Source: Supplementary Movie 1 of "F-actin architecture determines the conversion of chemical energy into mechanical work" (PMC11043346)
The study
The authors enclose purified actin and skeletal muscle myosin II in water-in-oil droplets coated with a lipid monolayer. No cells are present. They image the actin network while measuring ATP use with an NADH-coupled assay, in which each ADP turned back into ATP oxidises one NADH to non-fluorescent NAD+.

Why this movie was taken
It is part of setting up the assay with different amounts of myosin. Five columns, left to right: control (no actin, no myosin), actin only, and 12.5, 25 and 50 nM myosin; actin, where present, is 6 µM. Top row: actin (red) and myosin (green), overlap yellow. Bottom row: NADH fluorescence (white) of the same conditions. The droplet lipids also include a small amount of green dye. Droplets were made on ice and warmed to 25 °C to start actin polymerisation. Confocal images of the droplet mid-plane; 21 frames, printed clock 0 to 20 min, about 1 min apart. Scale bars 10 µm.

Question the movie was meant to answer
How do the actin and myosin distribution and the NADH signal behave over time at each myosin concentration and in the controls?

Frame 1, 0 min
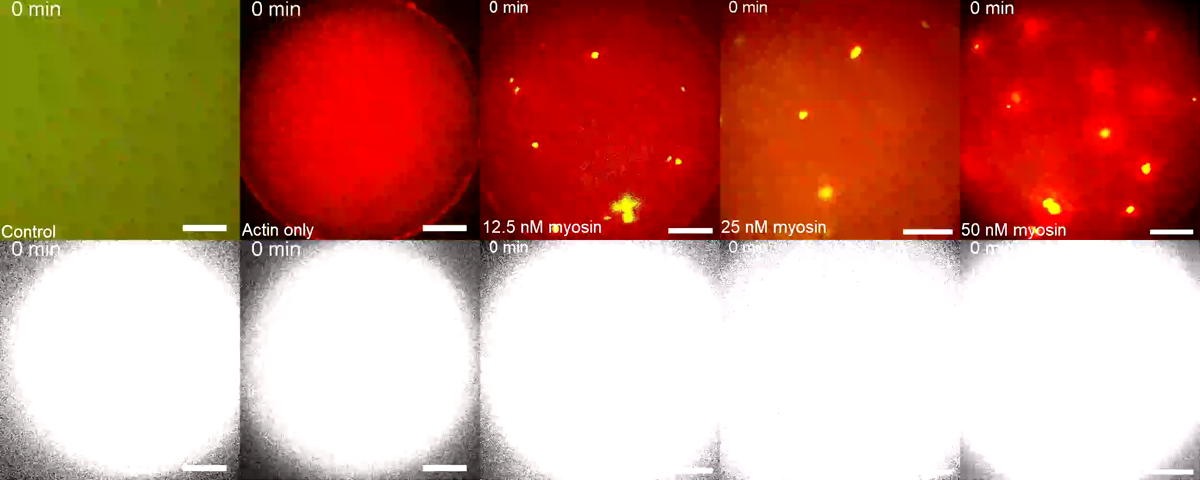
Each droplet is a cell-sized, cell-free actomyosin system. On warming, actin monomers assemble into filaments, and skeletal myosin II, which forms bipolar filaments under suitable salt conditions, pulls on them by hydrolysing ATP. Actin also hydrolyses ATP as it assembles and turns over. In the usual version of the coupled assay, pyruvate kinase rebuilds ATP from ADP and lactate dehydrogenase then oxidises NADH, so fuel stays available while NADH loss counts the ATP spent. The experiment asks how network organisation and fuel use change with motor dose; the two controls separate myosin's share from actin turnover and from background NADH loss or bleaching.

At clock 0, actin without motors is spread through the droplet, with a faint rim at the lipid boundary. All three myosin droplets already hold compact foci where myosin and actin overlap, including one large irregular cluster at 12.5 nM; at 50 nM, hazier actin-rich patches appear too. Myosin has therefore clustered with actin before or very soon after recording began, perhaps by early contraction or by aggregation during preparation. The control's diffuse signal cannot be myosin and probably includes the lipid dye. NADH is abundant in all five droplets, but the display is saturated, so early consumption would be hidden.

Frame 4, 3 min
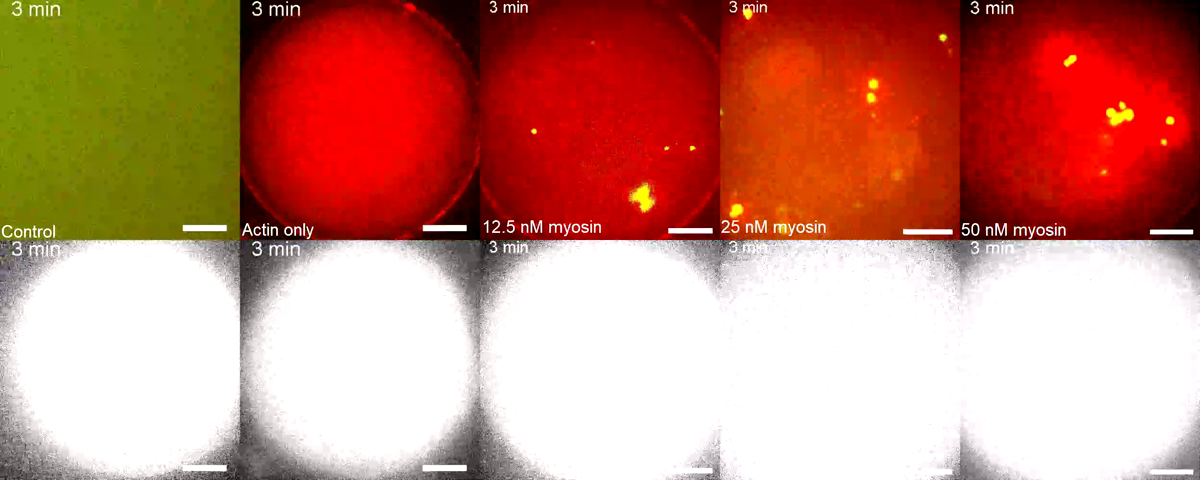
At 50 nM myosin, the motors are gathering the network across the whole droplet. For the first minute the myosin foci stay scattered, each in its own actin haze. By 2 min the actin has massed into one broad dense region toward one side, leaving the rest dimmer, and by 3 min several foci sit clumped inside it. Myosin probably pulls on filaments now long and connected enough to carry tension between foci, drawing them together with their actin; foci drifting through the focal plane could explain some losses.

At 12.5 nM, the large cluster tightens at 2 min but is broader and irregular again at 3, and fewer small foci lie in the plane, so neither change need be lasting contraction; bulk actin stays even. The 25 nM droplet is intermediate: foci shift, two lie close together, and broad faint patches appear in the actin. Actin alone remains diffuse, consistent with the gathering needing myosin.

NADH remains saturated in the droplet interiors. Only at 50 nM does the fainter margin clearly dim, by about 15%, perhaps early consumption. The margins at 25 nM, at 12.5 nM, in actin alone and in the control lose only about 4–7%, too little to rank ATP use.

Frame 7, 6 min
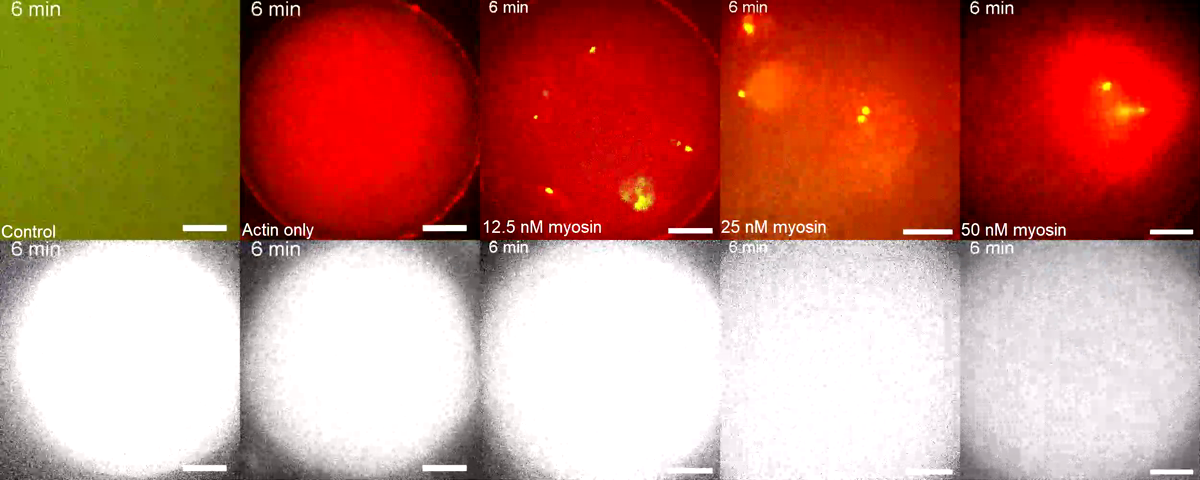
At 50 nM, the motors have pulled the network into one compact mass, and their fuel use now shows. From 3 to 6 min the actin draws into a rounded body with a dim surround, and the separate myosin foci give way to a diffuse, pointed core with one focus beside it. The foci have probably merged or dispersed into the core, though some may have left the focal plane.

NADH there drops below saturation from about 4 min and is clearly dimmer by 6 min. It falls throughout the droplet, not just at the actin mass, as expected if small molecules mix within seconds. At 25 nM it starts to fall later and less, as one actin–myosin patch tightens and brightens and a second, broader actin-rich region forms on the other side. This supports faster ATP use with more myosin, but saturation hides the onset and starting levels.

At 12.5 nM the large cluster looks looser and mottled while bulk actin stays even and NADH saturated. Actin alone stays diffuse. Its NADH margin recedes slightly, by about 12% since the start, but the control's recedes by about 8%, so most of this may be background loss or bleaching rather than polymerisation-linked hydrolysis.

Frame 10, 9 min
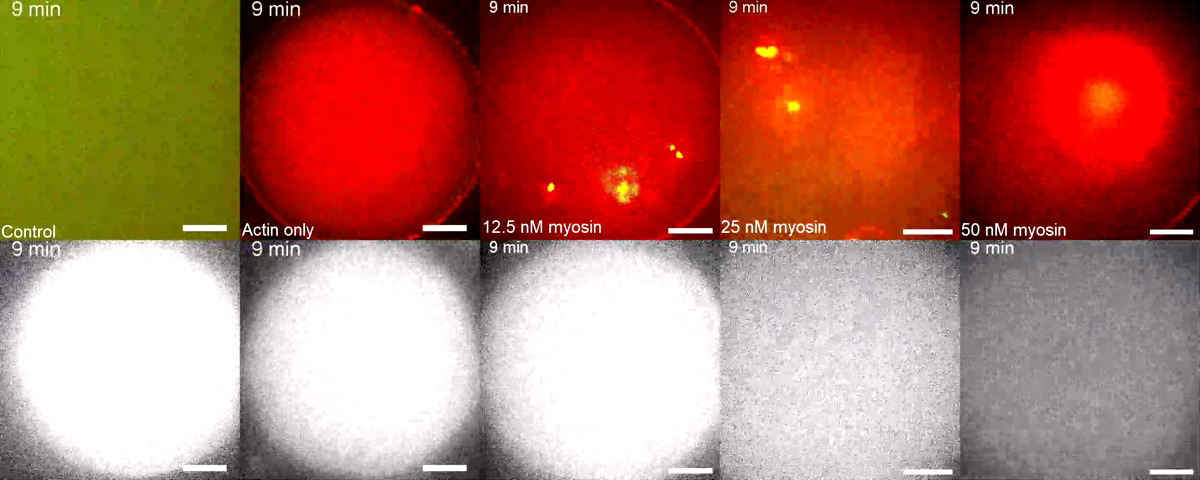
At 50 nM, myosin keeps burning ATP after most of the visible gathering is over. The actin mass loses its point and rounds up between 6 and 8 min, then changes little, while its myosin settles into a diffuse central core and the last separate focus disappears, probably absorbed or out of plane. NADH nevertheless falls steadily throughout the droplet to a dim grey. Motors probably keep cycling against a network under tension or turning over, so fuel use need not mean net movement.

At 25 nM, the motors gather actin regionally. The actin–myosin patch condenses into a compact focus by 7–8 min with another cluster nearby, while a separate broad actin-rich region stands on the far side, with dimmer network between them. NADH there now falls clearly, lagging 50 nM by roughly 2–3 min, which strengthens the link to motor dose.

At 12.5 nM, the large cluster persists, fewer small foci remain in plane, and bulk actin begins to brighten away from the edge. Its NADH margin has lost about a third or more, against about a fifth in actin alone, a first hint of myosin's share. The control interior stays saturated but its margin fades by about 15%, so some background loss or bleaching probably occurs everywhere; it is too slow to explain the fall at 25 and 50 nM.

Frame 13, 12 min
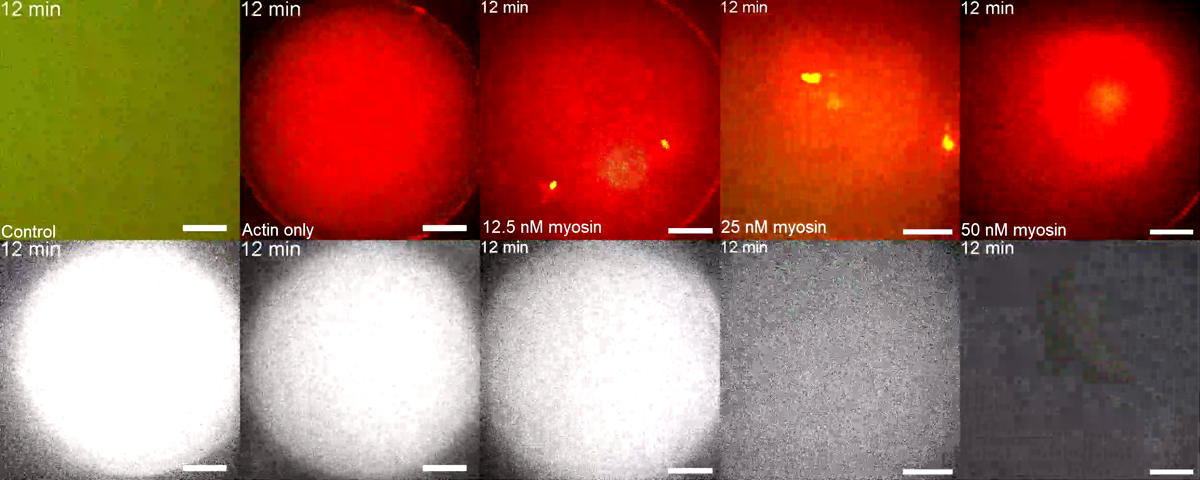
At 50 nM, myosin has driven the coupled assay almost to its floor. NADH falls to near-background by 12 min, while the contracted actin mass and diffuse myosin core barely change. ATP use can no longer be read well here, but that does not mean the motors have stopped: in the usual coupled assay, pyruvate kinase rebuilds ATP without needing NADH.

At 25 nM, gathering now spans the bulk network: the two actin-rich regions join from about 10 min into one broad body and the periphery dims. The upper cluster travels inward at about 3–4 µm/min with the neighbouring focus, which fades by 11 min, through dispersal or loss from the focal plane. Another cluster appears at the opposite side. NADH keeps falling, now a little over 3 min behind 50 nM.

At 12.5 nM, the large cluster abruptly loses its bright core by 10 min, leaving a granular patch, and the paired foci become one. Bulk actin slowly concentrates away from the edge, a change not seen in actin alone. NADH declines visibly, about twice as fast as in actin alone over these minutes, so myosin probably adds to the background loss. The control interior remains saturated, although its margin keeps fading.

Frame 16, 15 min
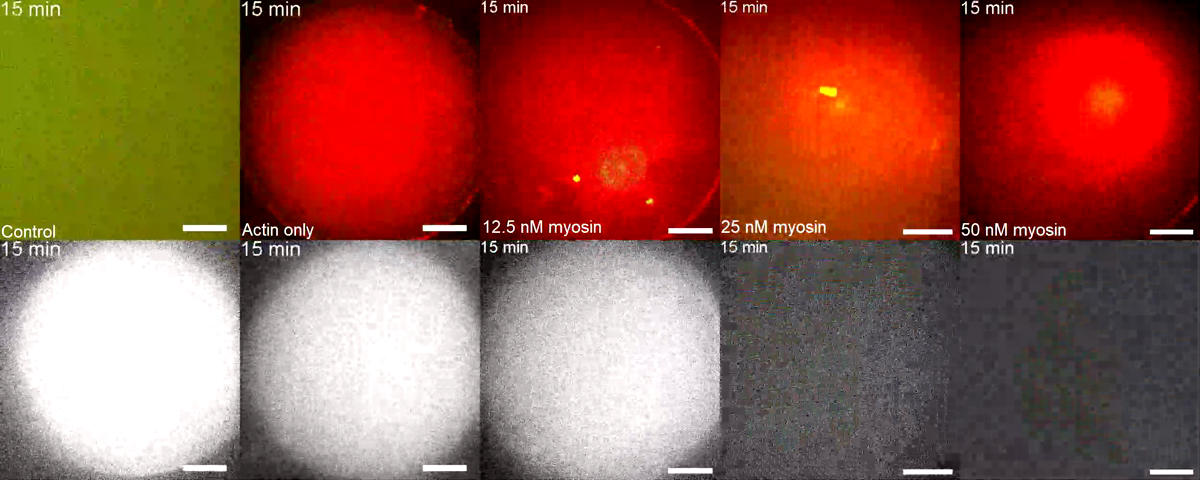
At 25 nM, myosin and actin keep spending ATP quickly, but the NADH readout is not yet at its floor. NADH drops throughout the droplet to a dark grey by 15 min, a level the 50 nM droplet passed nearly 4 min earlier, although this network is less compact than at 50 nM. Heavy fuel use therefore does not require full collapse into one tight mass. The actin now forms one broad body, and the upper actin–myosin cluster creeps inward toward its dim neighbour, slower than before at about 1.5 µm/min, probably under network tension. The cluster at the far side fades by 13 min, dispersing or leaving the focal plane.

At 12.5 nM, NADH goes from similar to actin alone at 12 min to slightly dimmer at 15, which supports a myosin contribution at this dose. The bulk actin keeps concentrating while its margin dims, so even this dose may gather the network slowly. One focus shifts toward the persistent granular patch, which fits that inward pull, though drift is possible.

The 50 nM mass is essentially static and its assay uninformative. The control interior stays saturated.

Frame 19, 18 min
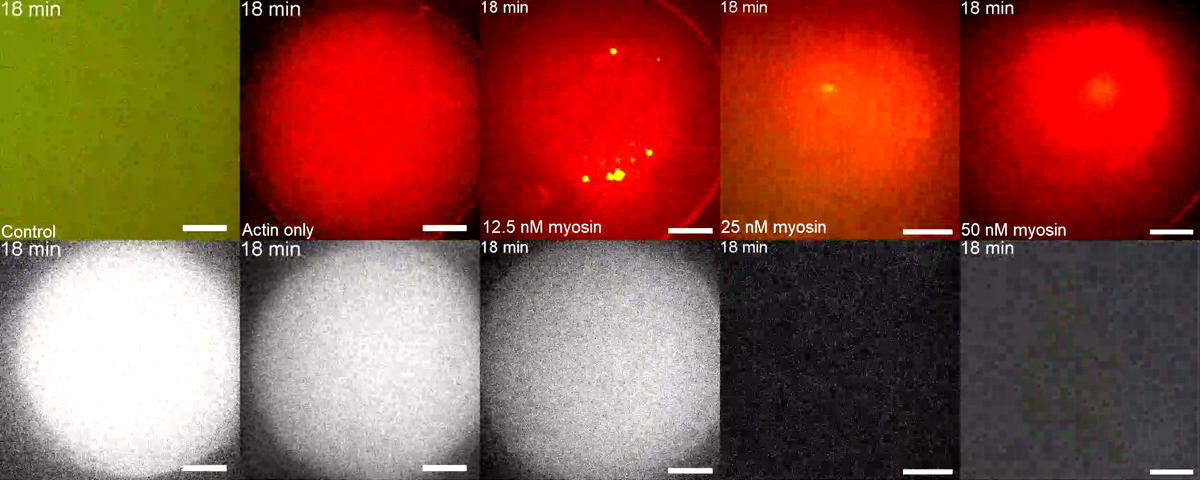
At 12.5 nM, myosin's share of the ATP bill now separates clearly from the loss in actin alone. NADH falls to mid-grey, about twice as fast as in actin alone, while most of the control interior stays saturated. Only one droplet represents each dose. The bulk actin is also visibly gathered now, with a brighter body and dimmer edges, so motors at this dose seem able to draw in the network, only slowly.

In the same droplet, the granular patch shows a bright core again at 16 min. By 17 min a group of discrete foci lies in its place and another focus appears at the opposite side, with little change afterward. Myosin may be breaking up the cluster, but such abrupt, separated appearances fit foci moving through the focal plane better, perhaps carried by the gathering network. The core "lost" by 10 min was therefore probably out of plane too, and the granular patch need not mean the cluster had loosened.

At 25 nM, NADH nears background only now, about 6 min after 50 nM; its darker level than at 50 nM cannot rank the two. Actin dims a little more at the periphery, suggesting slow tightening, and the bright actin–myosin cluster fades abruptly between 17 and 18 min, through dispersal or defocus. The 50 nM mass holds its shape.

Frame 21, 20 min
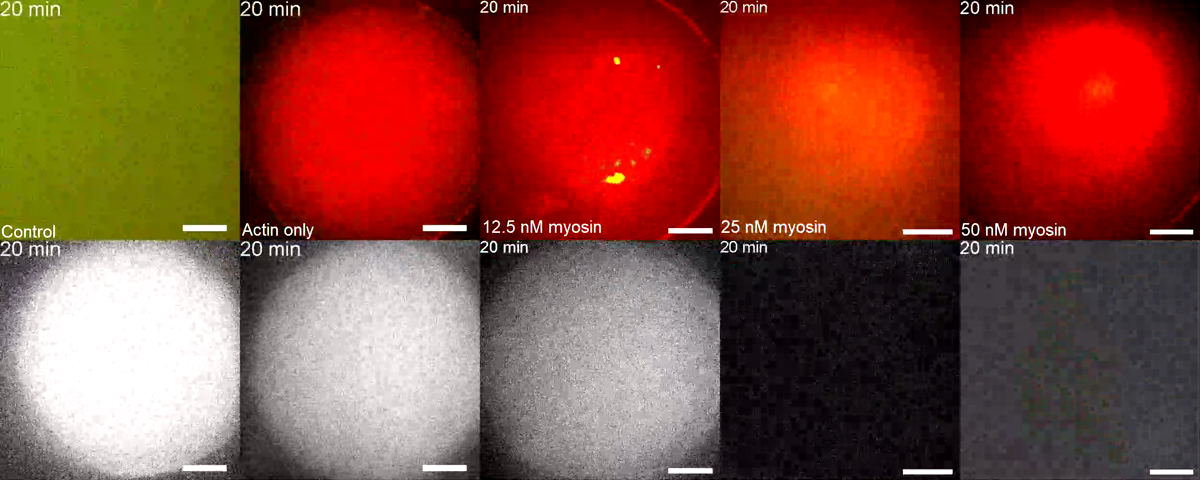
At 12.5 nM, myosin and actin are still drawing down ATP when the recording ends. NADH there dims further and stays below actin alone, which also declines slowly. The ordering of myosin doses holds to the end: 50 nM first, 25 nM 3–4 min behind at mid-range and later still to its floor, 12.5 nM far behind. Actin alone is dimmer than the control inside, but the two margins have faded by a similar amount, roughly 40%, and the starting levels were clipped, so actin's own ATP use is not clearly separated from background loss or bleaching. With one droplet per condition, this supports a dose-dependent trend but not a calibrated rate.

Gathering follows dose in speed and tightness. At 12.5 nM the bulk actin ends as a loose bright body with dim edges; two foci flanking the main cluster vanish by 19 min and a faint one is back near one site at 20, which fits movement through the focal plane better than disassembly. At 25 nM, the last actin–myosin focus fades into a broad actin body, dispersed or defocused. The 50 nM network ends as the most compact mass, its shape little changed, while its myosin core dims, through dispersal, bleaching or defocus. Ongoing motor activity in the two exhausted assays cannot be judged from NADH.

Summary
Each cell-free droplet holds actin that assembles on warming and, in three of them, myosin II, which pulls on filaments by hydrolysing ATP; NADH loss counts that spending. Myosin is already clustered with actin at 0 min. At 50 nM, motors mass actin to one side by 2 min and pull it into one compact body by 6 min, which rounds up by 8 min and then holds its shape while its myosin core later dims. NADH there drops below saturation from about 4 min and nears its floor by 12. At 25 nM, two actin-rich regions form by 6 min, join from about 10 min and tighten slowly into one broad body; NADH runs 2–4 min behind and nears its floor at 18–20 min. At 12.5 nM, foci pass in and out of plane while bulk actin gathers slowly and loosely from about 9 min, and NADH only reaches mid-grey by 20 min. Actin alone stays diffuse and loses NADH more slowly. The control interior stays mostly saturated, but its margin fades.

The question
Partly answered. Network-wide gathering is fast and compact at 50 nM (0–8 min), slower and broader at 25 nM (mainly 3–15 min), and slow and loose at 12.5 nM (about 9–20 min). Actin alone never gathers. NADH falls in the order 50, 25, 12.5 nM, then the droplets without myosin; the 6 and 12 min frames separate the higher doses, and 15–20 min separates 12.5 nM from actin alone. The margins of control and actin alone fade by a similar amount, so actin's own ATP use is not resolved from background loss or bleaching, which is still far too slow to explain the higher doses. In the paper's blebbistatin droplet at 50 nM (Movie 3), foci are present but actin does not gather and NADH stays high, which supports motor activity as the cause of both, not of the initial foci. One droplet per condition, clipped starting signals and a single optical plane prevent measuring rates or following individual foci.

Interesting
First, at 50 nM NADH keeps falling from 8 to 12 min while the actin mass barely changes. Myosin may cycle against a stalled or turning-over network; actin turnover may contribute too. I am fairly confident of the observation, less of the cause. Photobleaching actin and watching recovery, and inhibiting myosin after collapse, would test it.

Second, ATP use may not scale simply with dose: once unsaturated, NADH at 25 nM falls at about four-fifths the 50 nM rate, but at 12.5 nM only about half the 25 nM rate. Motors may cooperate at low dose, or the assay enzymes may limit the top rate; uneven encapsulation or a non-linear display could also explain it. Confidence is low. Calibrated NADH in many droplets, with excess coupling enzymes, would decide.

Third, bright myosin foci give way to a diffuse core inside the 50 nM mass. Myosin filaments may disperse among dense actin, or foci may merge or leave the plane. In the paper's 1 mM ATP droplet (Movie 4) foci persist inside the gathered actin, which suggests that ATP level matters. Confidence is low to moderate. Three-dimensional imaging with single-filament tracking would distinguish these.

